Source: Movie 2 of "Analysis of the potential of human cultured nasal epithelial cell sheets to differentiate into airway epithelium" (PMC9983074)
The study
The authors grow cell sheets from human nasal mucosa (inferior turbinate, taken during sinus surgery) in a keratinocyte medium, KCM. Such sheets are meant for grafting into the middle ear. They then re-culture the cells in different media and ask how the medium affects the cell types formed, using antibody staining, qPCR, electron microscopy and live filming.

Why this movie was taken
It is the live view of the re-culture in PneumaCult air-liquid interface medium (P-ALM), a medium used for airway epithelium. Sheets were trypsinized, seeded on 12-well culture inserts, kept submerged for 1-2 weeks until confluent, then cultured at an air-liquid interface for 2-3 weeks. A high-speed camera filmed the living culture. The image is a single greyscale panel; no fluorescent marker is described. The paper gives no frame rate, playback speed or scale for the movie, and the frames seen carry no clock or scale bar. There are 99 frames.

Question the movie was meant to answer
Does the living re-cultured cell layer show any movement, and if so, of what kind and where in the field?

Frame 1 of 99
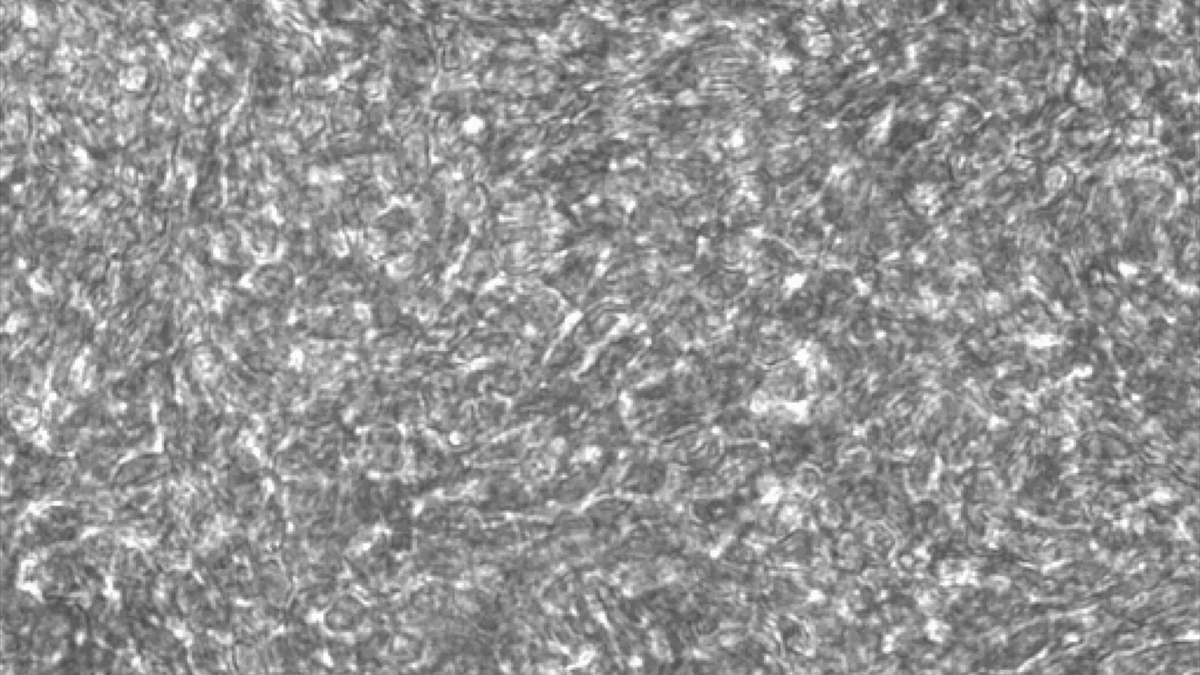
The nasal epithelial cells form a continuous, crowded layer, with no open gap in the field, as expected of a culture grown to confluence on a porous insert and then exposed to air. Contrast here comes from how cells and their borders refract light, so bright rims, rounded bodies and fine striations overlap through the thickness of the layer, and no cell type can be named from them.

In other airway cultures, basal cells proliferate to make the sheet, and air exposure in a differentiation medium drives some of their progeny to become mucus-secreting or multiciliated cells. Multiciliated cells build hundreds of motile cilia, whose dynein motors burn ATP to slide microtubules and bend each shaft, typically around ten times a second. Coordinated beating carries mucus across the nasal lining, and a middle-ear graft would ideally provide similar clearance.

The experiment asks whether cells previously expanded in KCM regain that function in P-ALM. Streaks follow different directions in neighbouring areas, probably reflecting cell borders or elongated cells, perhaps at several depths; they are not evidence of cilia. One still cannot show beating. Rapid, repeated flicker confined to fixed patches would support it, whereas drift of the whole field or loose particles would not.

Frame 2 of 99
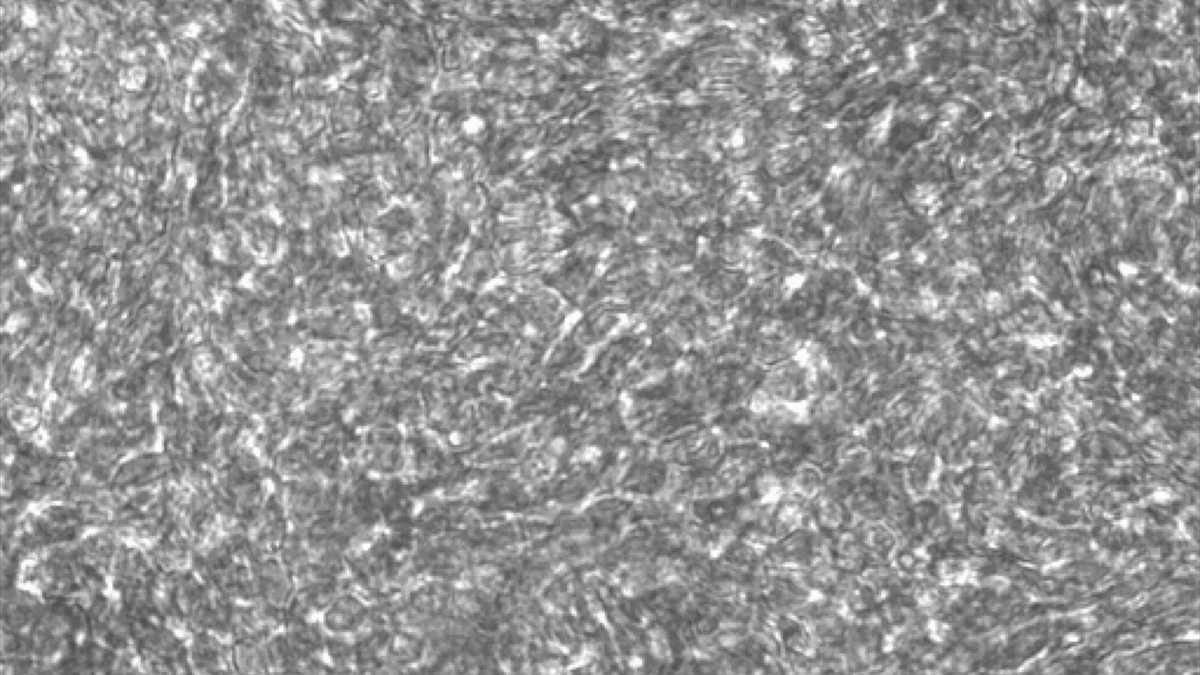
The epithelial layer holds its position over this single frame step: the bright cell rims, rounded bodies and long streaks keep the same places and neighbours, so neither the sheet nor its cells have visibly migrated. That is expected of a confluent epithelium, whose cells are held by junctions to one another and by adhesions to the insert, and which rearranges far more slowly than cilia beat.

The fine texture above some of these anchored cells has nevertheless changed. The change is about twice as strong in scattered patches, many about as wide as one rounded cell profile, as in the quiet cells between them. Cilia sweeping above fixed cell bodies would change the light in this patchy way. Part of the faint, even difference over the whole field comes from compression of the movie's first frame, but that should not pick out particular cells. Two frames still cannot show a return stroke, so beating is likely here but not yet demonstrated; the same patches would have to come back to their starting appearance.

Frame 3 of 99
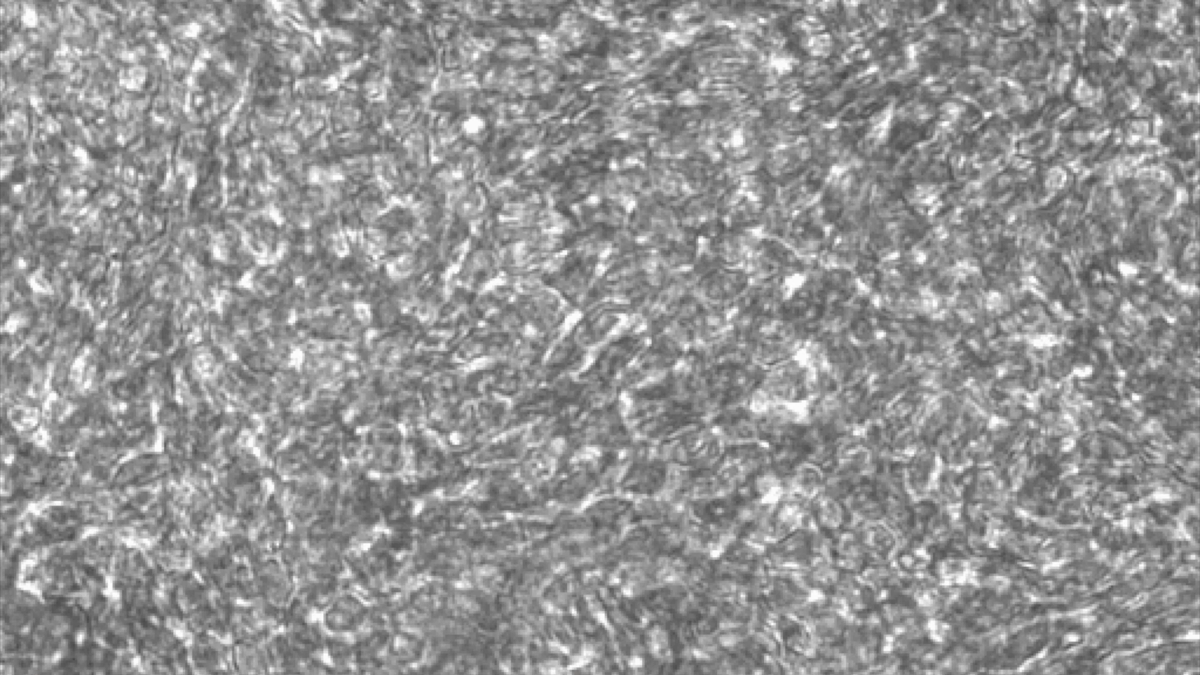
The epithelium again stays in place: cell borders, the paired elongated bright profiles and the bright clumps near them keep their positions and spacing, so there is no sign of cells crawling, the sheet contracting or the whole field drifting. Junctions and attachment to the insert would explain this stability over what is probably a very short interval.

Above this still layer, the scattered patches that changed in the previous step go on changing. Their texture now differs more from frame 1 than it did in frame 2, while the quiet cells between them barely add to their difference. Cilia partway through a stroke would do this, moving further from their starting posture while the cell below stays fixed. Random image noise should not favour the same small groups of cells twice, so the case for beating is stronger. A movement that only goes one way could still be a shift of mucus or of surface folds, and a return is needed to tell them apart.

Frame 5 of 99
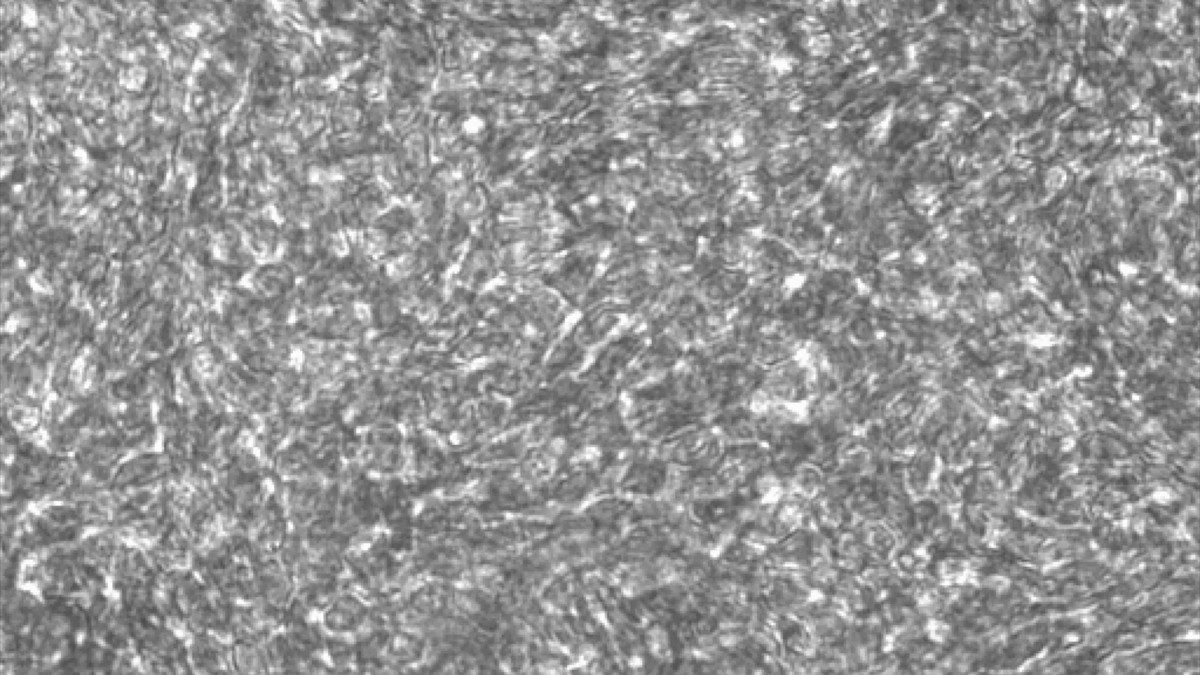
The texture in the active patches now turns back toward its starting state, as expected when cilia recover after a stroke. Their difference from frame 1 was largest around frames 3 and 4 and has fallen clearly by frame 5, while the quiet cells between them hold a constant low level. The cells below do not take part: the polygonal profile, the long bright border near it and the compact bright bodies around them keep their shapes and neighbours, so nothing has crawled or contracted measurably.

This reversal argues against mucus slipping in one direction, which would not put the old pattern back, and against compression noise, which would not come back in the same cells. In other airway cells, dynein drives both the stroke and the recovery, and an elastic axoneme returns near its starting posture each time. Ciliary beating is therefore the best explanation, although no single shaft is resolved. No loose material is seen streaming across the surface, so the movement returns to its place rather than carrying anything visible.

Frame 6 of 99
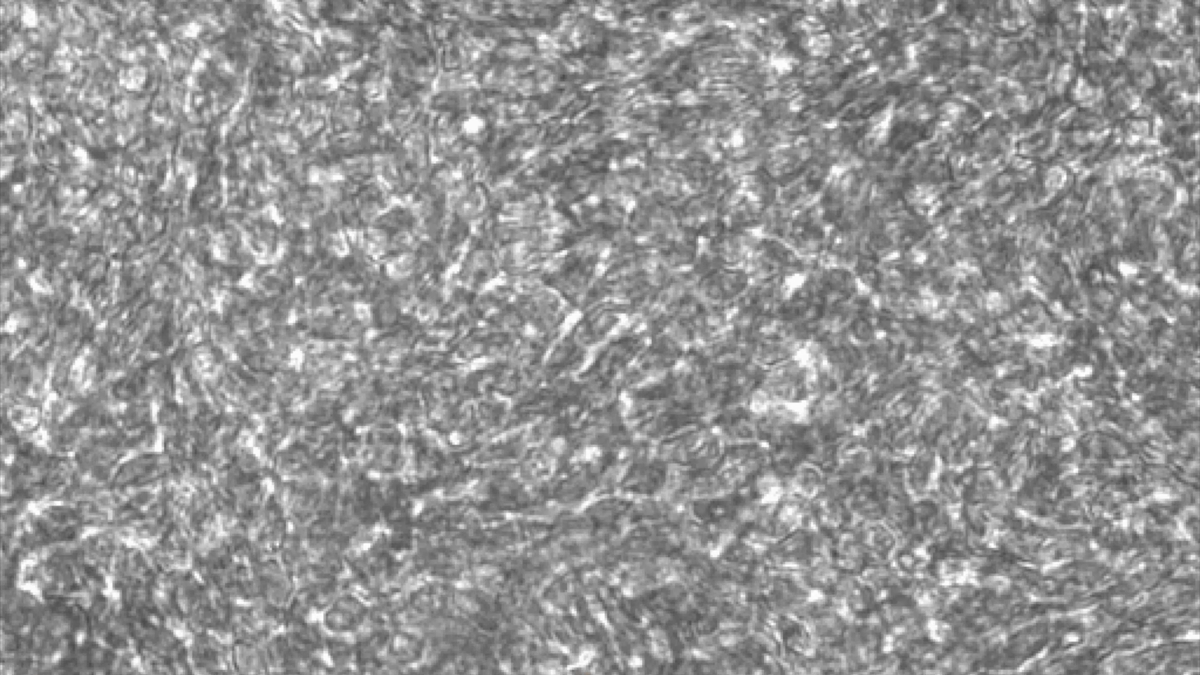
Many active patches have now completed about one full cycle: by frame 6 their texture resembles frame 1 more closely than at any frame since the start, after differing most about two frames in. In the patch just below the compact bright cluster, the same light state has returned after roughly four to five frames. That is the repeat expected of a ciliary beat, in which each cilium strokes, recovers and starts again.

The return is incomplete across the field, probably because different patches take slightly different times per beat and so are already out of step. The paired elongated profiles, the small round bright body below them and the long border beneath keep their shapes and spacing, so the cells have not visibly crawled, contracted or shed. The sheet acts as a fixed floor while its surface moves. Without a frame rate, a beat of about four to five frames cannot be converted to a frequency in hertz.

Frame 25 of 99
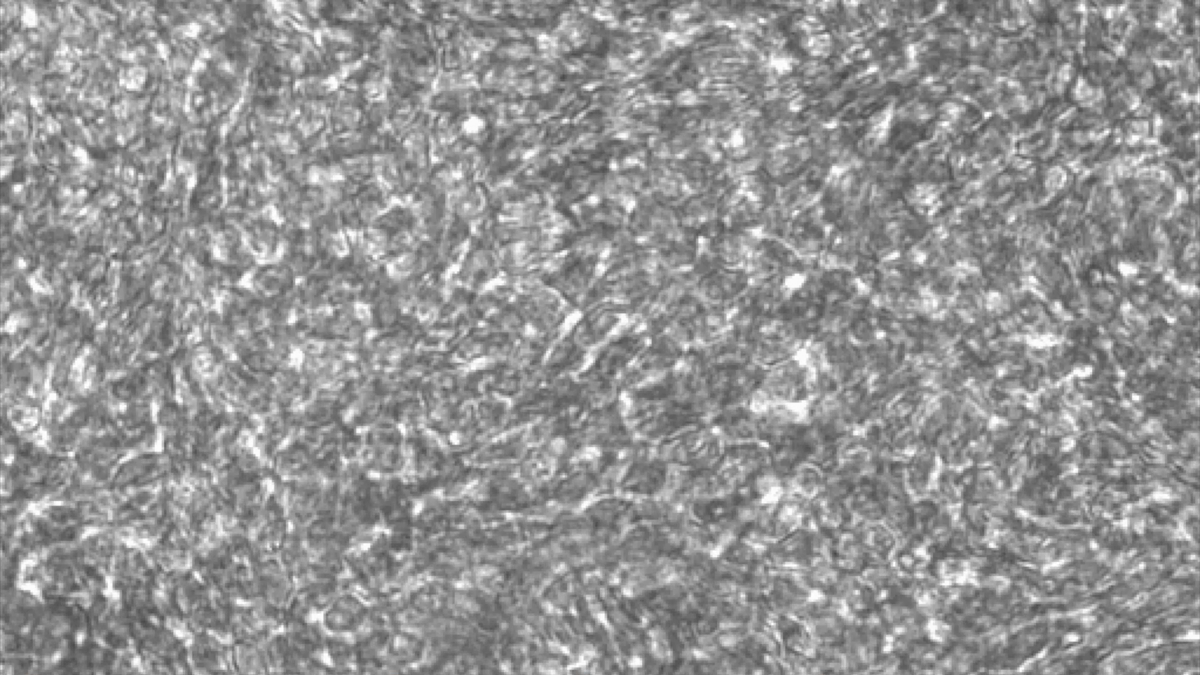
The nasal epithelium keeps beating: about four cycles pass in these nineteen frames in the patch just below the compact bright cluster, and rhythmic flicker runs at the same time in many other patches spread over the field. Most of them repeat every three and a half to six frames, each at its own rate. A single lamp or a vibrating stage would give all of them one rhythm, so separate groups of cilia, each setting its own pace, are the likelier source.

The cells below stay put. The paired elongated profiles, the large bright clump beside them and the small round bodies keep their places and neighbours, so the layer has neither drifted nor contracted, and no cell has visibly rounded up or left. Epithelial cells crawl far too slowly to contribute on this timescale. Each cilium is only about a quarter of a micrometre wide, so seen from above the strokes appear as rippling texture rather than as separate shafts. No material is visibly carried across the surface, so transport is not shown.

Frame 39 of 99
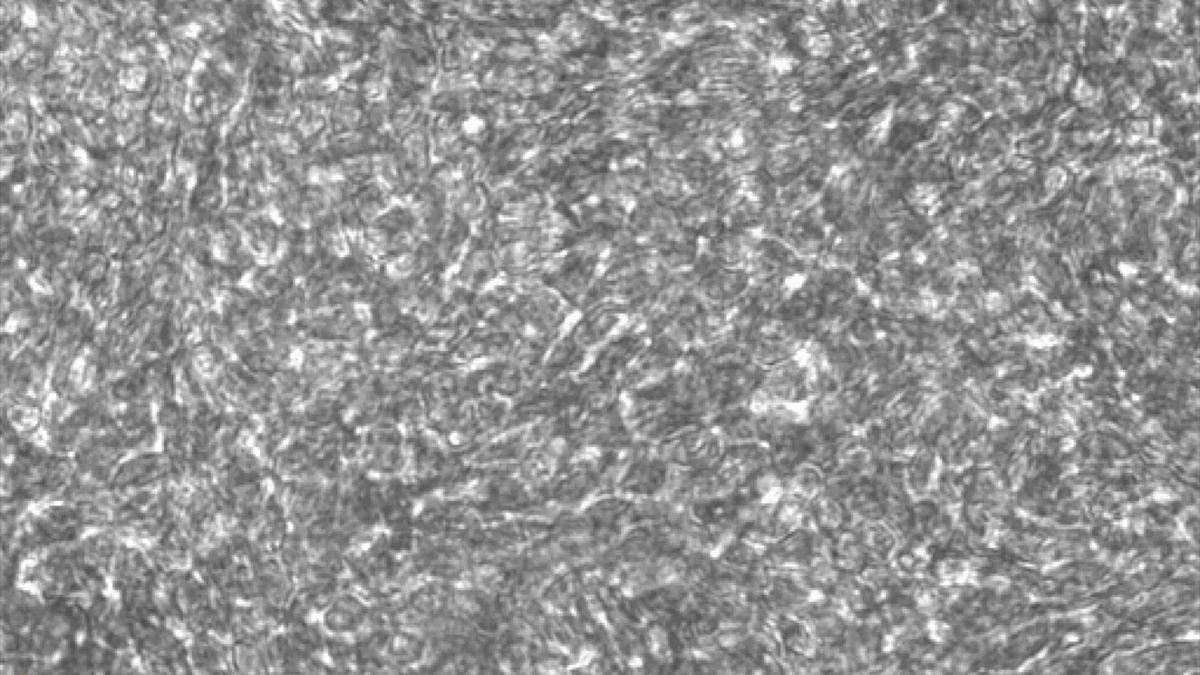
The rounded profiles below the large clump carry a steady beat, about three cycles in these fourteen frames, while their borders stay fixed. Other patches beat at the same time elsewhere, with quieter cells between them. This is the pattern expected of multiciliated cells set among nonciliated or out-of-focus neighbours. In other human bronchial cultures, small patches of neighbouring ciliated cells share a beating direction (PMC7242329); many patches here are about as wide as one rounded profile, and the larger ones probably span several cells.

Compression is not a good explanation: its clearest effect, a small step between frames 30 and 31, is an extra change across quiet and active areas alike and does not break the local rhythms. The large clump, the compact bodies around it and the paired elongated profiles keep their shapes and neighbours, so the cells remain anchored, with no visible crawling, contraction or shedding. The quiet areas may lack cilia, or their apical surface may lie out of focus.

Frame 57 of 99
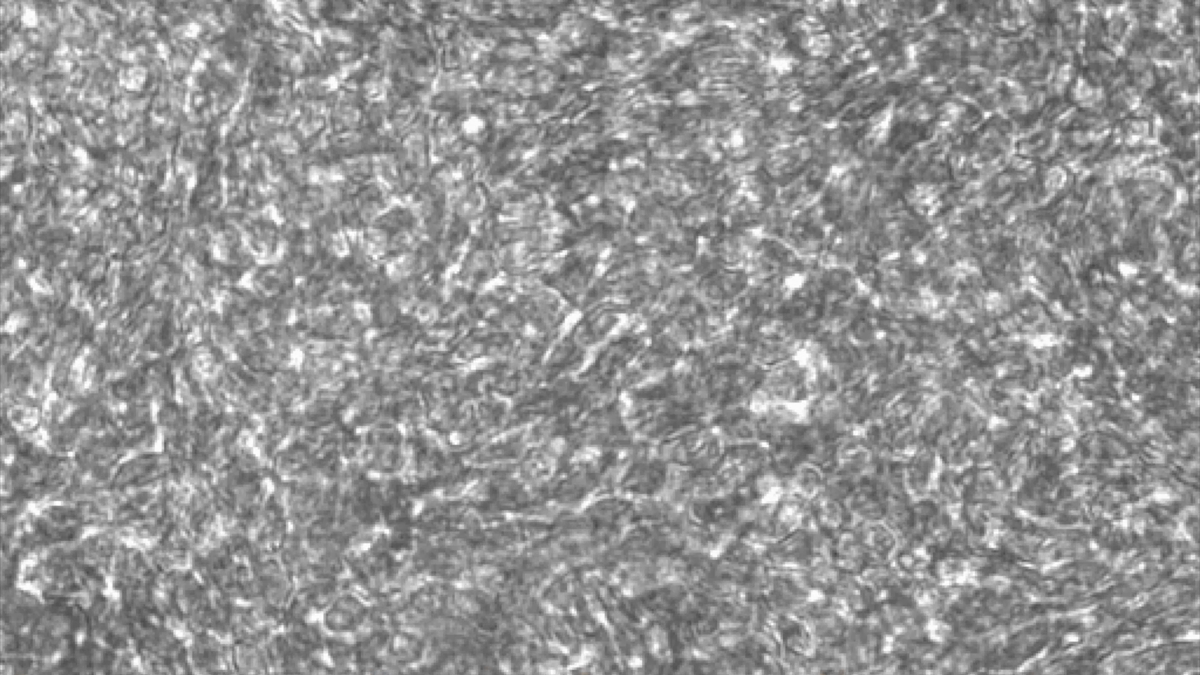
The nasal epithelium goes on beating without a change of pace: the patch below the compact cluster completes about four more cycles in these eighteen frames, and the other active patches keep both their own rates and their strength. Steady beating needs a continuous supply of ATP to the axonemal dyneins, so the ciliated cells appear to be well energised, if cilia are the source.

The cell bodies remain still. The large bright clump, the rounded profiles below it and the long cell borders nearby hold their places, so the layer shows no net crawling, contraction or cell loss: junctions and the insert hold each cell while its cilia return to the same posture after every stroke. Comparing only the first and last of these frames would miss the movement for that reason. No particle is seen carried over the surface. In other airway cultures, directed transport also needs neighbouring cells to align their strokes and a suitable mucus layer, so its absence here fits with active cilia.

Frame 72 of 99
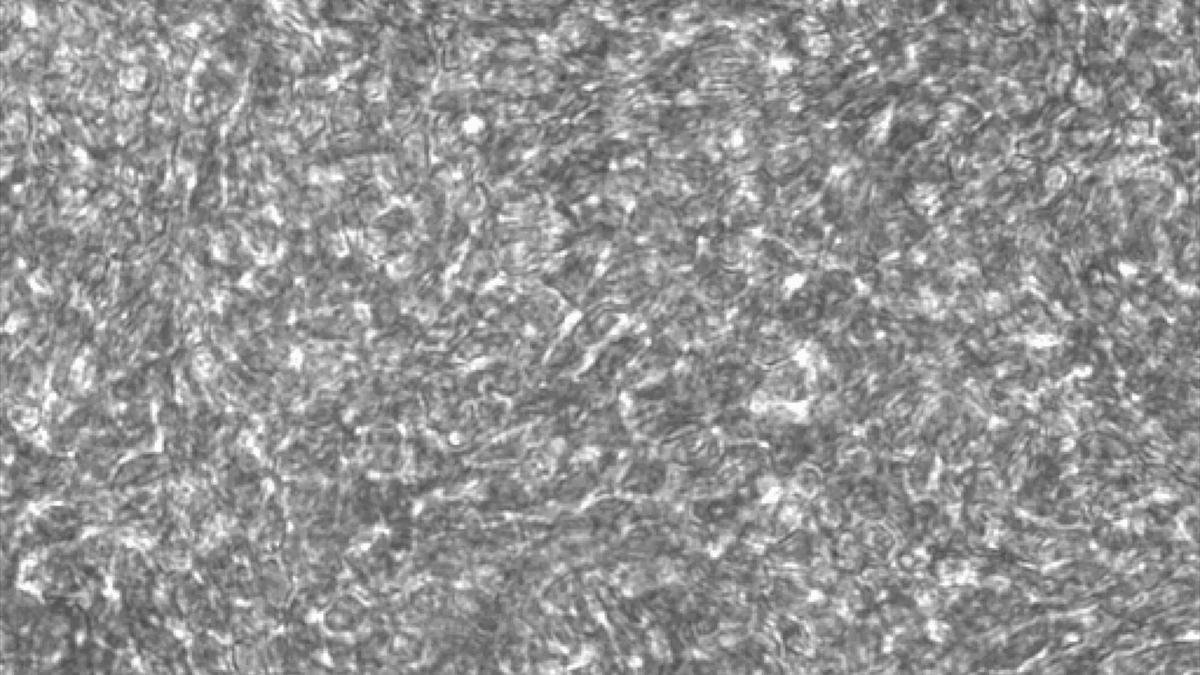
The active patches keep beating through these fifteen frames, just over three cycles in the one below the compact cluster, and they remain independent of one another. Because each repeats at its own interval, most pairs of patches hold no fixed phase relation, so no single wave of beating sweeps across the sheet. Within many of the larger patches the flickering spots are mainly in step or in opposition. Cilia moving together within a cell or a small group could produce this, as a bright feature swings back and forth between two places.

The large bright clump, the cells beside it and the curved borders below them keep their shapes and neighbours, so no cell has visibly migrated, contracted or left the layer, and no material has been carried across the surface.

The re-cultured sheet has therefore probably formed working cilia in many places, but has not organised them into one coordinated field. Cilia staining of the same area would confirm which cells carry them.

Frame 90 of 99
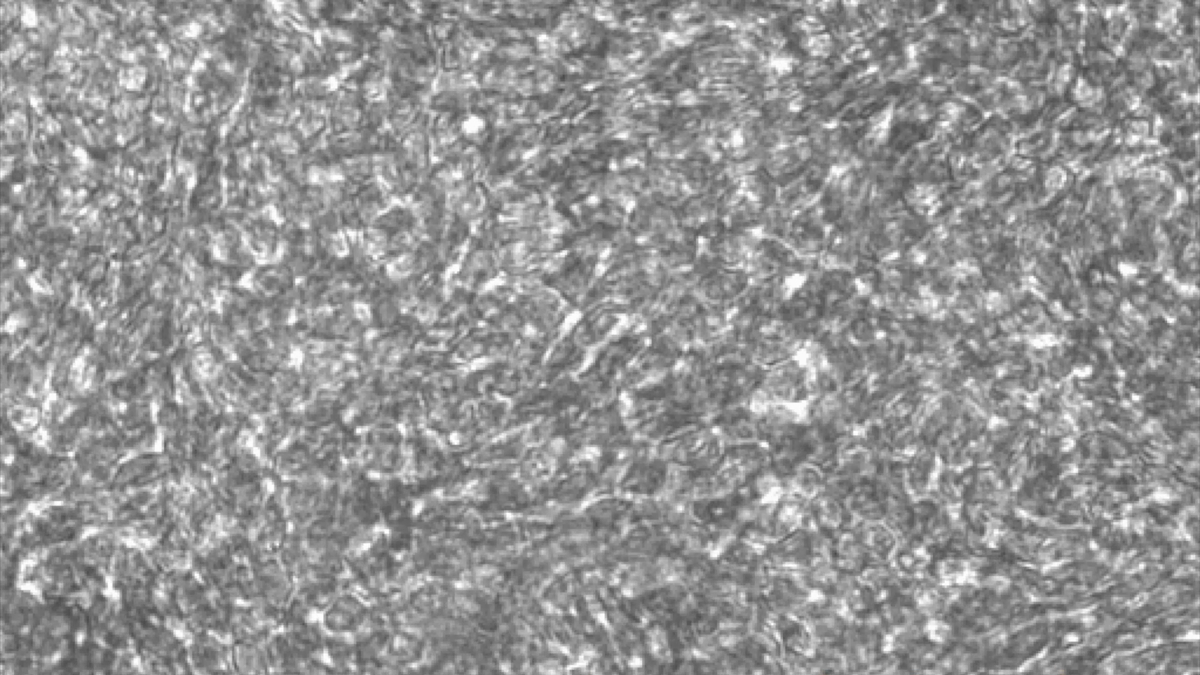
Beating continues over these eighteen frames, close to four cycles in the patch below the compact cluster, with no general pause, slowing or fading among the active patches. A dying or ATP-starved culture would probably lose its rhythm, so this persistence suggests that the cells stay healthy under the camera for this short time.

The epithelium beneath remains anchored. The curved bright border beside the large clump, the ring-shaped profiles below it and the compact cluster keep their shapes and neighbours, and no cell has visibly crawled, contracted or detached. Hardly any net displacement has built up since the movie began, so the movement is nearly all to and fro. No mucus or debris has been carried past these cells. Either the strokes are too poorly aligned to drive flow, or there is simply nothing loose in view to reveal it. The patches are separated by areas that stay quiet, so the beating is spread over the sheet without covering it evenly.

